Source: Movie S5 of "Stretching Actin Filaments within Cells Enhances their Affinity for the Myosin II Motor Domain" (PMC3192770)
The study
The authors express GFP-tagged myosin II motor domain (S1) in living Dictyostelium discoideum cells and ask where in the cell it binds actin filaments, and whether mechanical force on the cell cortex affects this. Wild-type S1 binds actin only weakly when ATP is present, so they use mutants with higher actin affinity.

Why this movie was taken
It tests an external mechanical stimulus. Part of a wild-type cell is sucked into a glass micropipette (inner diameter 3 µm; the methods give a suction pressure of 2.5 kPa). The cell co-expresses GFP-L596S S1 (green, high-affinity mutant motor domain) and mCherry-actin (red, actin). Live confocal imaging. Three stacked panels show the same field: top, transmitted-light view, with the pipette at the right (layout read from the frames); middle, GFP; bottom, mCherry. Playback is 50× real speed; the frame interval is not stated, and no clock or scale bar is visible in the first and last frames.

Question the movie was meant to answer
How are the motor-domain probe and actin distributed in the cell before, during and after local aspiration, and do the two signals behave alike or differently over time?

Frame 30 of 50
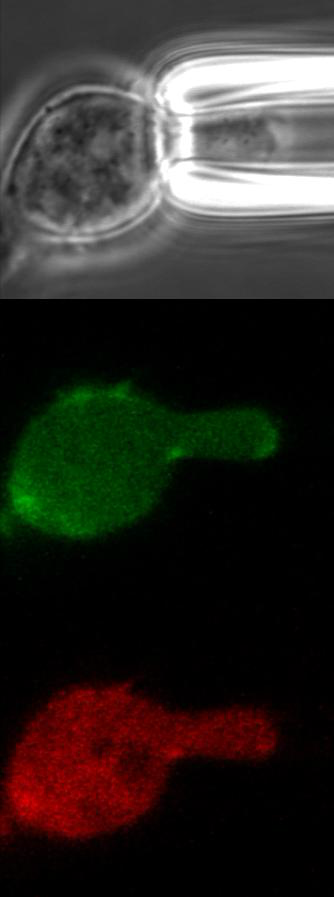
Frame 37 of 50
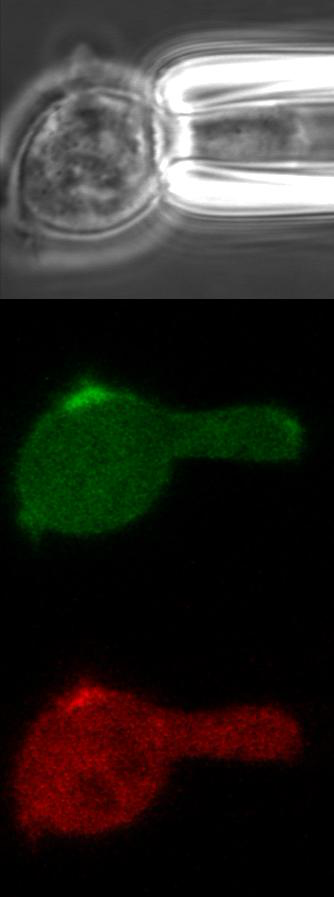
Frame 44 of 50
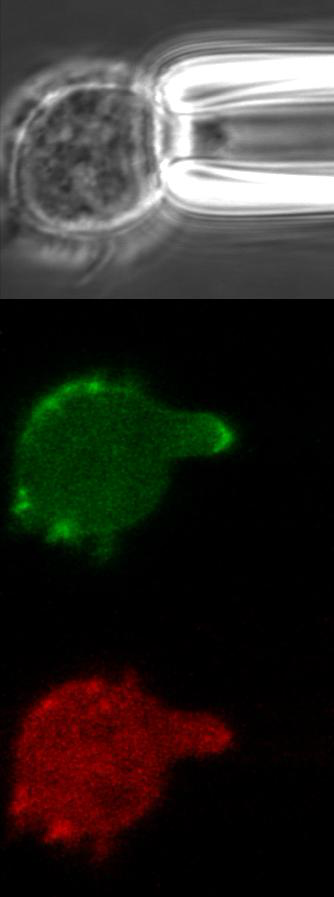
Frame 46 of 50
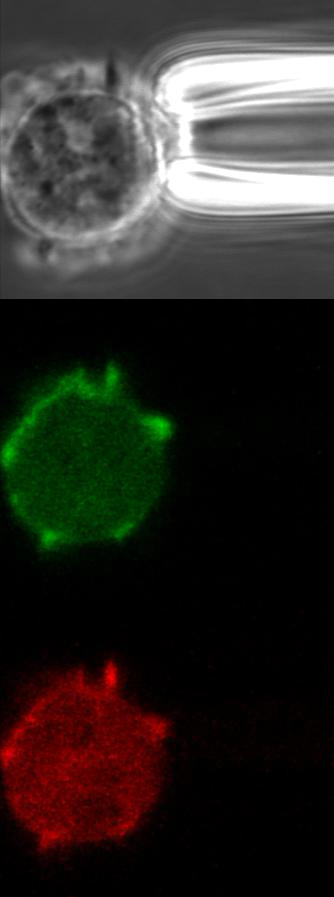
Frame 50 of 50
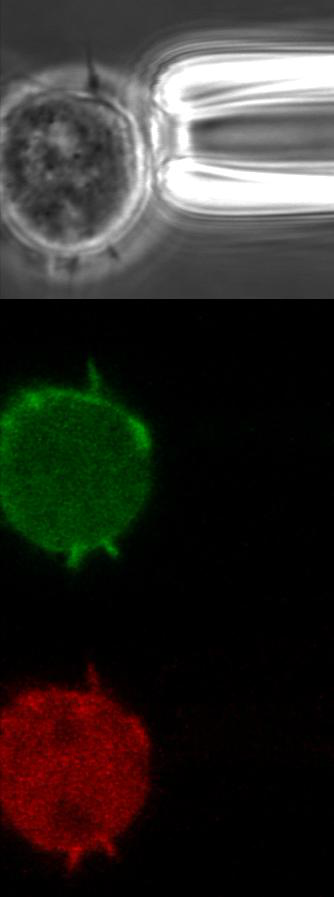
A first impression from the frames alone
The cortex keeps a mark of where it was aspirated: S1 outlasts the lobe and most of the actin excess. Seen: once the bump is absorbed at about frame 48, S1 spreads into a crescent that is still well above the cytoplasm at frame 50, while actin there is only a faint edge. The lobe is gone, so remaining deformation or folding explains this less well than it explains the knob. Inference: filaments may keep a changed conformation or a changed set of bound proteins after load, or bound heads may stabilise that state co-operatively. Slow release by a high-affinity mutant is the plainer explanation.

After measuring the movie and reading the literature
Myosin-head patch lingers briefly after cell escapes pipette
In the one cell filmed, a bright patch of a myosin-head probe stayed for about 15 seconds (to the end of the film) where a sucked-in lobe had been, but the film cannot show that it outlasts the actin beneath it, and the paper's own graph already covers this period.

Several tests that this claim needs cannot be run: no FRAP, no filament-specific or membrane marker, no stated time of suction release, one cell, and only about 15 s after the S1 peak (3 s per frame, inferred from Fig. 3B).

What is seen, in 1 of 1 cell: as the aspirated lobe of this Dictyostelium cell retracts, the high-affinity myosin motor probe (S1) gathers at its tip, peaks in a small knob at frame 45 and flattens into a crescent that lasts to frame 50. In all six frames from 45 to 50 it is the brightest S1 sector of the cortex, 1.93 times cytoplasm at the end. Saturation, bleaching and channel offset do not explain it.

That S1 outlasts most of the actin excess is not established. Above quiet cortex, with channels registered, S1 keeps 0.64 of its early excess and actin 0.72; the difference is -0.08, with a 90% interval of -0.35 to 0.15. Actin looks faint because its excess is about four times smaller on a bright background. Other measurements go against equal decay: relative to cytoplasm, mean S1 excess keeps 62% and actin 25%, and the paper's Fig. 3B shows the same tendency. Quiet-cortex actin is only about 0.65 of cytoplasm, so a baseline of 1 exaggerates the actin loss, but the noise allows a real difference of up to about 0.2-0.35.

The S1/actin ratio at the site is 1.83-2.17 in frames 40-50, above every other bright patch in those frames (1.22-1.73). After registration the flank before full contact reaches 1.71-1.85, close to but below the crescent. The ratio does not rise as the patch fades.

The plainest account is the dispersing remnant of a cap gathered during retraction. That this cap contracts is inferred from the paper's description of escape. Slow release of the mutant head would make S1/actin rise, which is not seen here, though Fig. 3B rises briefly. Continuing tension is possible. Filament memory is not excluded, but it requires load to have ended, which is not shown. The one other aspiration movie, with a myosin I motor, shows no patch; it is a different probe, so repetition is untested.

The source paper plots this interval without comment: Fig. 3B falls from about 4.1 to 2.7 for GFP and from 1.65 to 1.1 for mCherry, and Fig. 3A at 138 s shows the patch. The nearest related idea opened, PMC5071871, is in vitro and without load. What remains new is only an inconclusive comparison of the two decays.

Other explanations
1) Slow release of a high-affinity mutant head, with actin leaving first. FOR: L596S has raised time-averaged affinity; actin falls faster on the cytoplasm baseline. AGAINST: S1/actin at the site does not rise after frame 45 in a check, although Fig. 3B rises from about 2.5 to 2.8 at 135 s before returning to 2.5. Needs FRAP, which is absent. Probability 0.16.
2) The cortex is still under tension, from contraction or continuing suction, so S1 reports present stretch. FOR: the paper describes escape and states no suction release; the pipette stays in place. AGAINST: the edge is clear of the bore. No tension measurement. As the sole cause, 0.12.
3) Filament memory or co-operatively held state after load. FOR: S1/actin at the site stays at 1.88-2.17 against 1.22-1.73 at other bright patches, frames 45-50. AGAINST: end of load is not shown; the ratio drifts down; unaspirated flank comes close (1.71-1.85). Probability 0.06.
4) Membrane fold, focus, bleaching or channel offset. FOR: a 1-px offset inflates ratios on upper-right edges. AGAINST: the crescent survives registration, cytoplasm is flat, no saturation. No membrane marker. Probability 0.03.

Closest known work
Nearest: PMC3192770 (source, opened): same cell, plots the same tail. Left as new: only a comparison of the two decays above quiet cortex, which is inconclusive.
PMC5071871 (opened, passages): in vitro, S1 that is bound only transiently inhibits cofilin, and the authors allow that the effect may persist after S1 leaves. Same idea of persistence; no load, no cells.
PMC7246755 (opened; the searched words matched only the reference list; abstract): review of actin allostery; no aspiration recovery found.
PMC4632591 (abstract only): model of bleb retraction by cortex reforming; no S1 probe, no aspiration.
Source references 28, 46 and 47 report transient myosin II accumulation and escape; known only through the source text, not found in searches 15, 21, 24, 25.

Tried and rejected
Saturation and bleaching rejected. Channel offset, about 0.5 px in y and 1 px in x (median), was corrected; this withdrew my earlier statement that the untouched flank has the same S1/actin ratio as the crescent. Decay equality was tested with three band depths, two registrations and a bootstrap: no difference resolved, and the 8-px band is uninformative. Cytoplasm-baseline measures disagree and are reported. The tip-cap series in a check was not used because its band caught the blurred rim. Movie S6 is dim, blurred and a different probe, so it is not a control for decay.

